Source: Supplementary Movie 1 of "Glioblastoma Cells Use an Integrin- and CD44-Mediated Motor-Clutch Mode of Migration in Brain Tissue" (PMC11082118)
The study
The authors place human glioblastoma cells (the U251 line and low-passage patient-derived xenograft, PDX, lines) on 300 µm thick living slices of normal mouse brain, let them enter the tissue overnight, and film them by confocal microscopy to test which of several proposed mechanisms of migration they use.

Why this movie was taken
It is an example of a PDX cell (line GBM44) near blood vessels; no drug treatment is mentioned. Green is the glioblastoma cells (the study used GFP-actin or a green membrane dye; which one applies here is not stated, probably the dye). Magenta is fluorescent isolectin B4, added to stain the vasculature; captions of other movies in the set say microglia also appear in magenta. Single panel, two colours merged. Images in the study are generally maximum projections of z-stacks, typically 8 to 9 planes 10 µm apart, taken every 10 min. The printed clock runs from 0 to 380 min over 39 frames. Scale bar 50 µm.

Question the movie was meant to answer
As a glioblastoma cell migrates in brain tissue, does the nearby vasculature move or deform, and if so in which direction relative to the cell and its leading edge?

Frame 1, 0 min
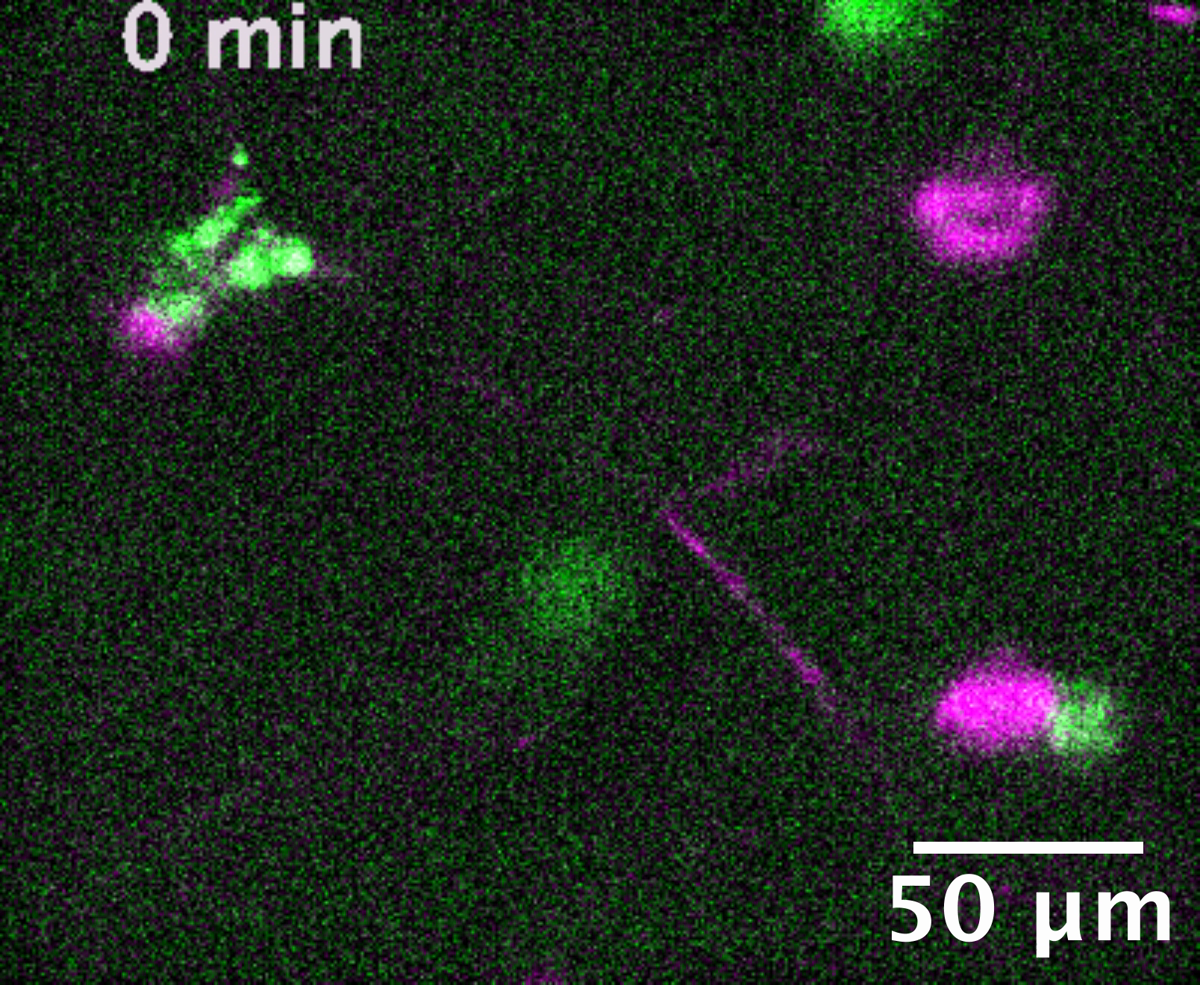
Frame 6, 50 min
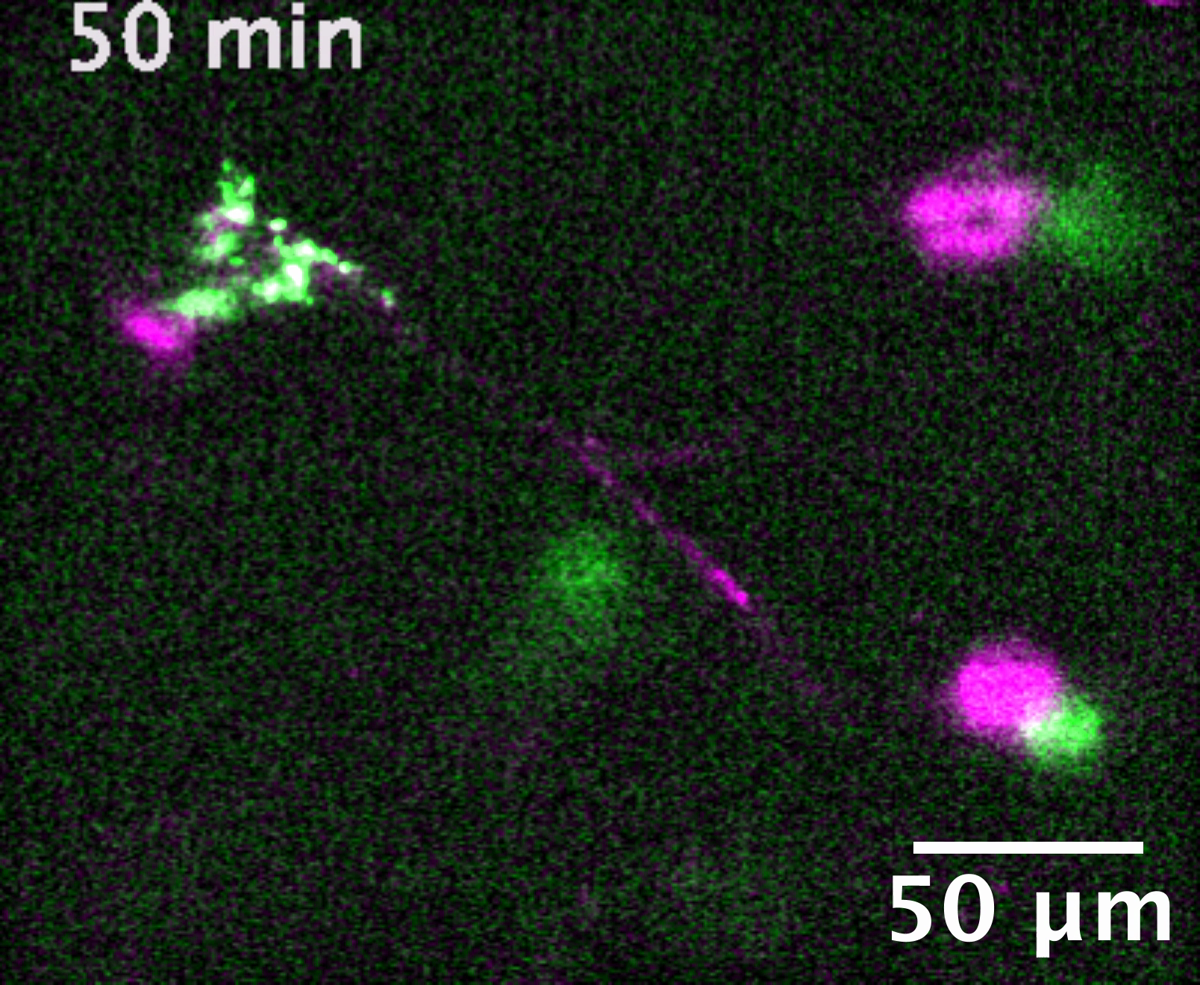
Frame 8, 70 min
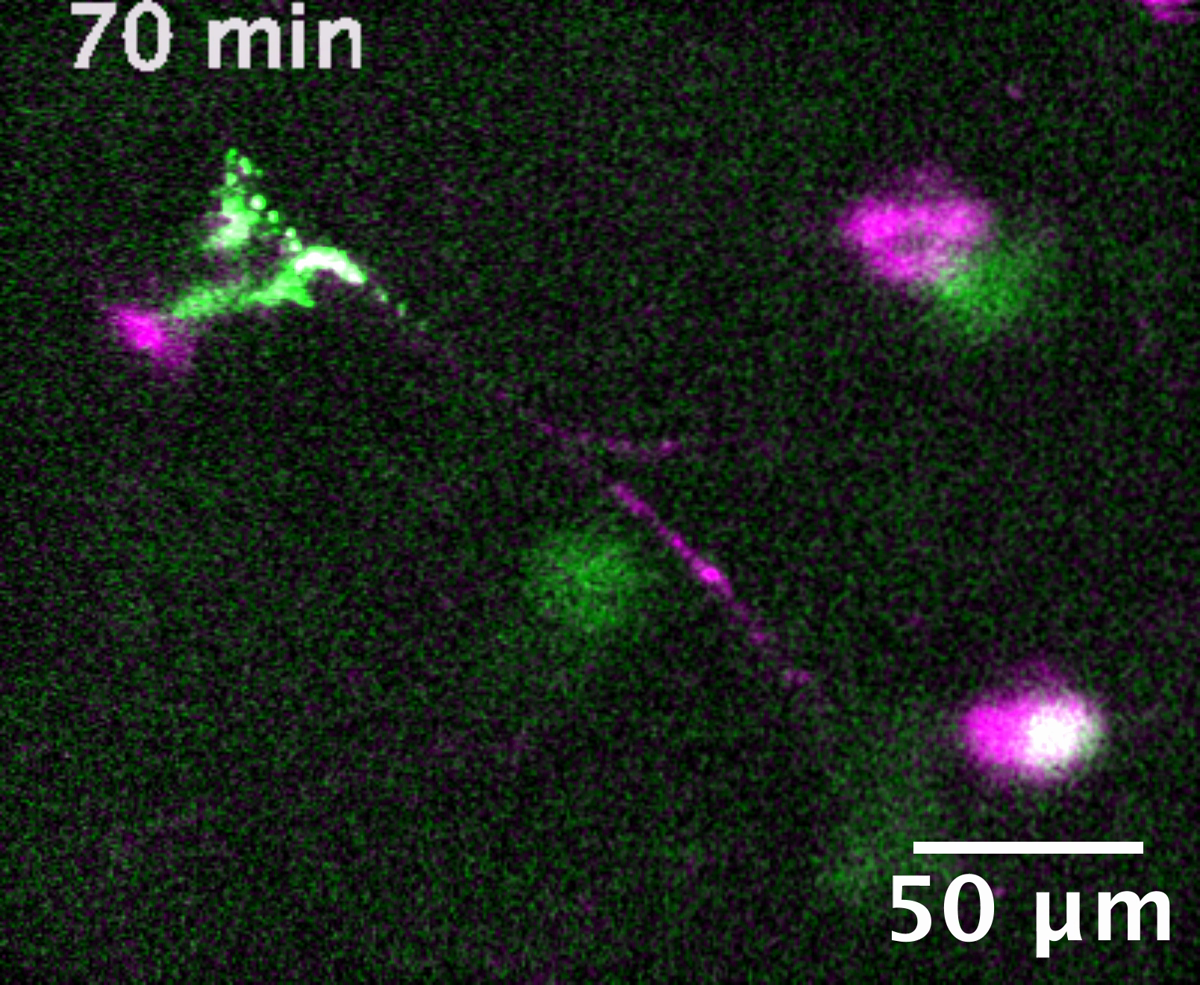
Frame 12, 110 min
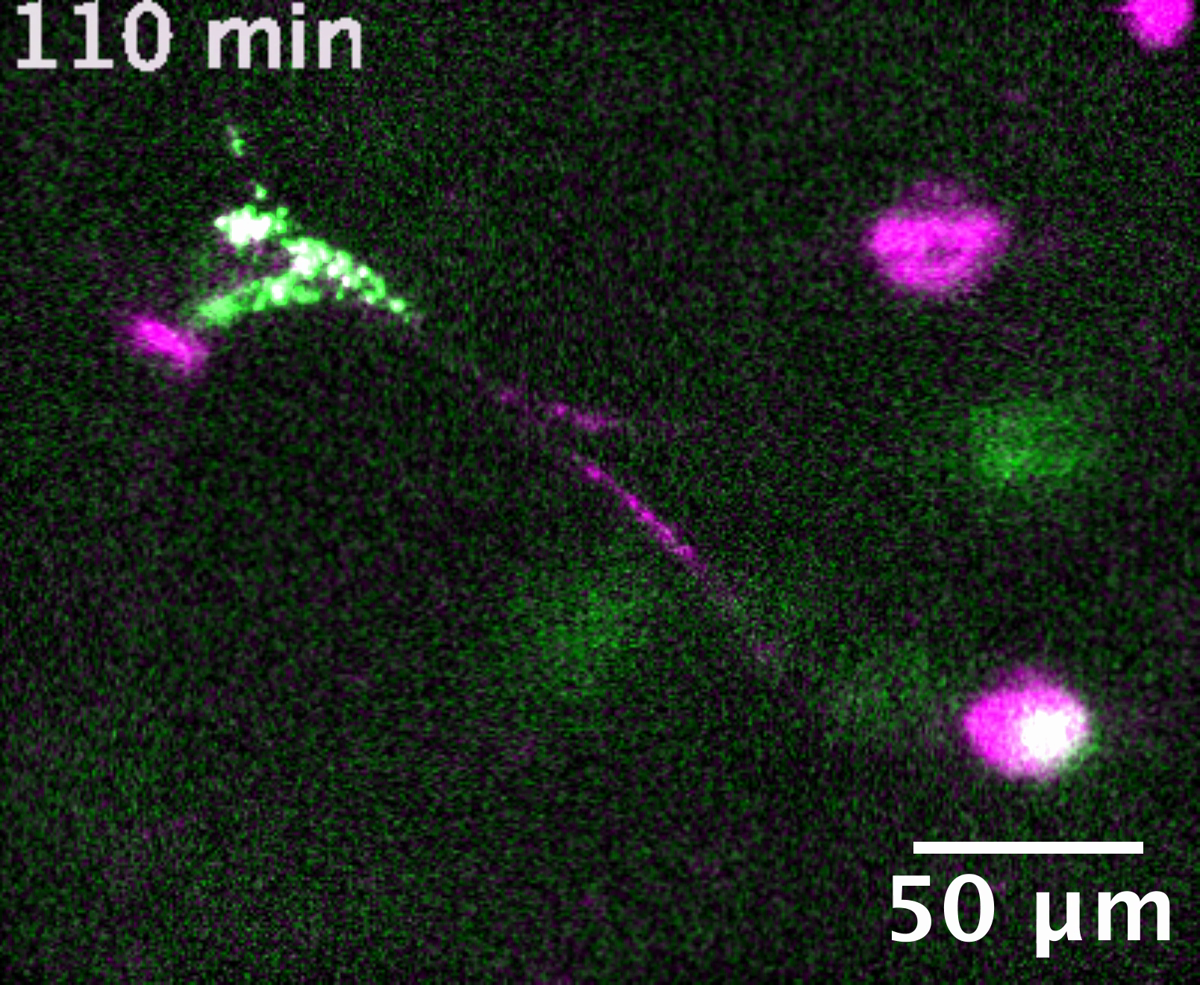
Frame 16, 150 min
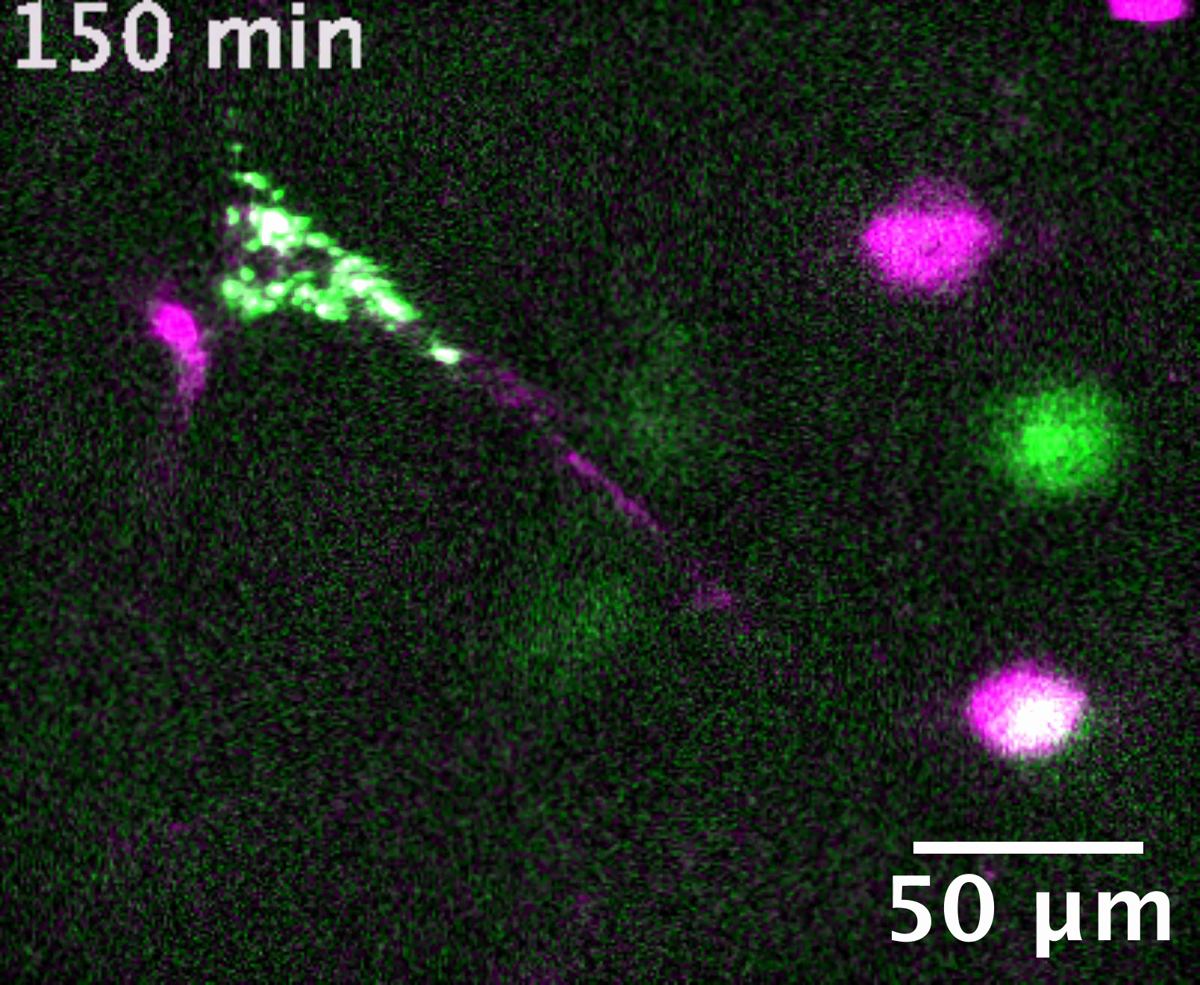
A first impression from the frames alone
The 'vessel' behaves like the granular cell's own branched leading process being reeled in and pruned. Seen: the strand is very thin and forks once. From 40 min a faint isolectin line runs from the fork to the cell's tip. The fork, the bright spot and the visible far end all move toward the cell, while the side branch fades and shortens until it is barely visible by about 140-150 min. No strand is seen sliding in to replace the far end. A bright spot develops mid-strand instead of the strand thinning, and the cell later travels along the same line. Known: capillaries are continuous tubes held in matrix, whereas neurons and glioma cells in brain can migrate with a branched leading process, lose one branch and move the body into the other. Inference: some or all of the strand may be an isolectin-binding process of this cell (tumour or microglial), or of a partner cell. The early inward motion would then be process retraction and not vessel deformation. Traction on a compliant vessel remains possible, because the far end may simply leave the imaged depth. This matters because the strand is the movie's main strain gauge.

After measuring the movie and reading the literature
Strand near tumour cell is pulled, not retracted
In this one movie a thin forked strand does slide toward a tumour cell, but it carries no detectable tumour dye, keeps its side branch for two hours while the branch folds in, and stretches at its far end, so it behaves like a separate cord being pulled (the paper calls it a blood vessel, which was not tested with a second marker) and not like the cell's own arm being reeled in.

What could not be tested comes first: the movie has one magenta stain and no depth, so whether the strand is a vessel is untested, and a test for a link from the strand to a second strand further out did not beat its controls. All statements about the strand rest on one cell.

The first reader proposed that the magenta 'vessel' is the cell's own branched leading process, being reeled in and pruned. The inward motion is real. The fork travels about 38 µm in 100 min and the bright spot about 37 µm in 80 min, while a nearby static speck shifts about 4 µm in 210 min.

Two parts of the description do not hold. The side branch keeps a length of 26-34 µm in 9 of 12 traced frames up to 130 min, with shorter readings at 40, 50 and 130 min, and swings from -18 to about +11 to 18 degrees. It becomes hard to see by 140-150 min because it comes to lie along the main strand. And strand does arrive from the far side: a faint tail is present at the start, and a distal spot then moves about 30 µm and stops. Its gap to the main spot widens from 26 to 32-36 µm, although one alternative peak at 100 min gives 30. This suggests a cord held at its far end.

Colour is the strongest evidence. The strand has no measurable green in 8 of 8 frames, while cell-edge pixels equally bright in magenta carry 83-95 levels (7 of 7 frames). A fine process without dye granules could escape this test, and the piece nearest the cell does hold a little green. Human cells also largely lack the sugar isolectin B4 binds (established knowledge). At the end, magenta material lies beside and behind the cell.

Two other movies agree. In Movie 3 a green-free mass moves about 35 µm toward a U251 cell. In Movie 2 a green-free segment is drawn about 30 µm inward and, once the cell has moved on, is found back near its starting area, though hidden in between and not smoothly. Return after release is what Liu et al. 2019 described for U251 cells.

The paper shows this movie in Fig. 1B and its kymograph in Fig. 1F as vessel pulling. The supported reading is thus the published one. Separate pulled cord: about 85%; the cell's own process: about 4%; a mouse partner-cell process: about 10%, open until CD31, laminin and Iba1 are stained. That myosin-driven pulling causes the motion is inferred.

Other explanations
A. The granular human cell's own branched leading process: about 4%. For: aligned, junction moves in, body follows, slight green on the nearest part. Against: no green in the strand (8 of 8 frames), branch not lost progressively, far-end supply, magenta left beside the cell, IB4 specificity.

B. Process of a mouse partner cell (microglia- or pericyte-like) hauled in by the tumour cell: about 10%. For: captions of Movies 5 and 6 put microglia in magenta; the captured magenta is a compact mass by 260-320 min. Against: no soma seen on the strand earlier; Movie 2's strand remains after the cell has gone. Not excluded with one magenta stain. This still counts as a separate pulled cord.

C. The granular cell is a dye-loaded mouse phagocyte and the strand is its process: about 3%. Its granules hold both colours. Against: the same green test and the material left beside it.

D. Drift, focus or display artefact as the main cause: about 1%. The speck shifts only about 4 µm and strand parts move by different amounts. Depth change probably does contribute to fading of the far tail. The remaining few per cent is unspecified.

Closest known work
PMC11082118 (source, opened): same movie, same inward motion, read as vessel traction. Left as new: only the check that the strand is green-free and that the branch folds and is not lost.

PMC6818150 (Liu et al. 2019, opened), nearest independent paper: U251 cells in isolectin-stained mouse slices; 6 of 8 pull the vessel at the front (mean 4.2 nm/s, one example 6.7) with relaxation at the rear (3.8 nm/s); 2 of 8 push. Same stain, direction and similar speed; different cell line. Pulling and return are therefore known.

PMC7642122 (interneuron leading-process branching in slices; listed in a check, not opened): the behaviour the first reader invoked, in neurons.

PMC5124743 (microglia-glioma contacts in zebrafish; listed in a check, not opened): bears only on rival B.

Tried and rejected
- Patch tracking of the side-branch tip failed (correlation down to 0.39); replaced by thresholded tracing, itself unstable at 40, 50 and 130 min.
- Patch tracking of the bright spot lagged the visible peak after about 80 min.
- The far edge of the bright part at a fixed threshold jumps (96-129 µm between 80 and 150 min) as the distal spot crosses the threshold; not used.
- The thin link at 300-320 min did not beat off-strand controls.
- Summed strand intensity in a fixed box (382-617) shows no clear trend and was not used, since the cell enters the box.
- The outer strand's lead end is thresholded just above the scale bar, so its 8 µm return is approximate.
- The Movie 2 reference filament is too noisy for drift correction (x 304-365).

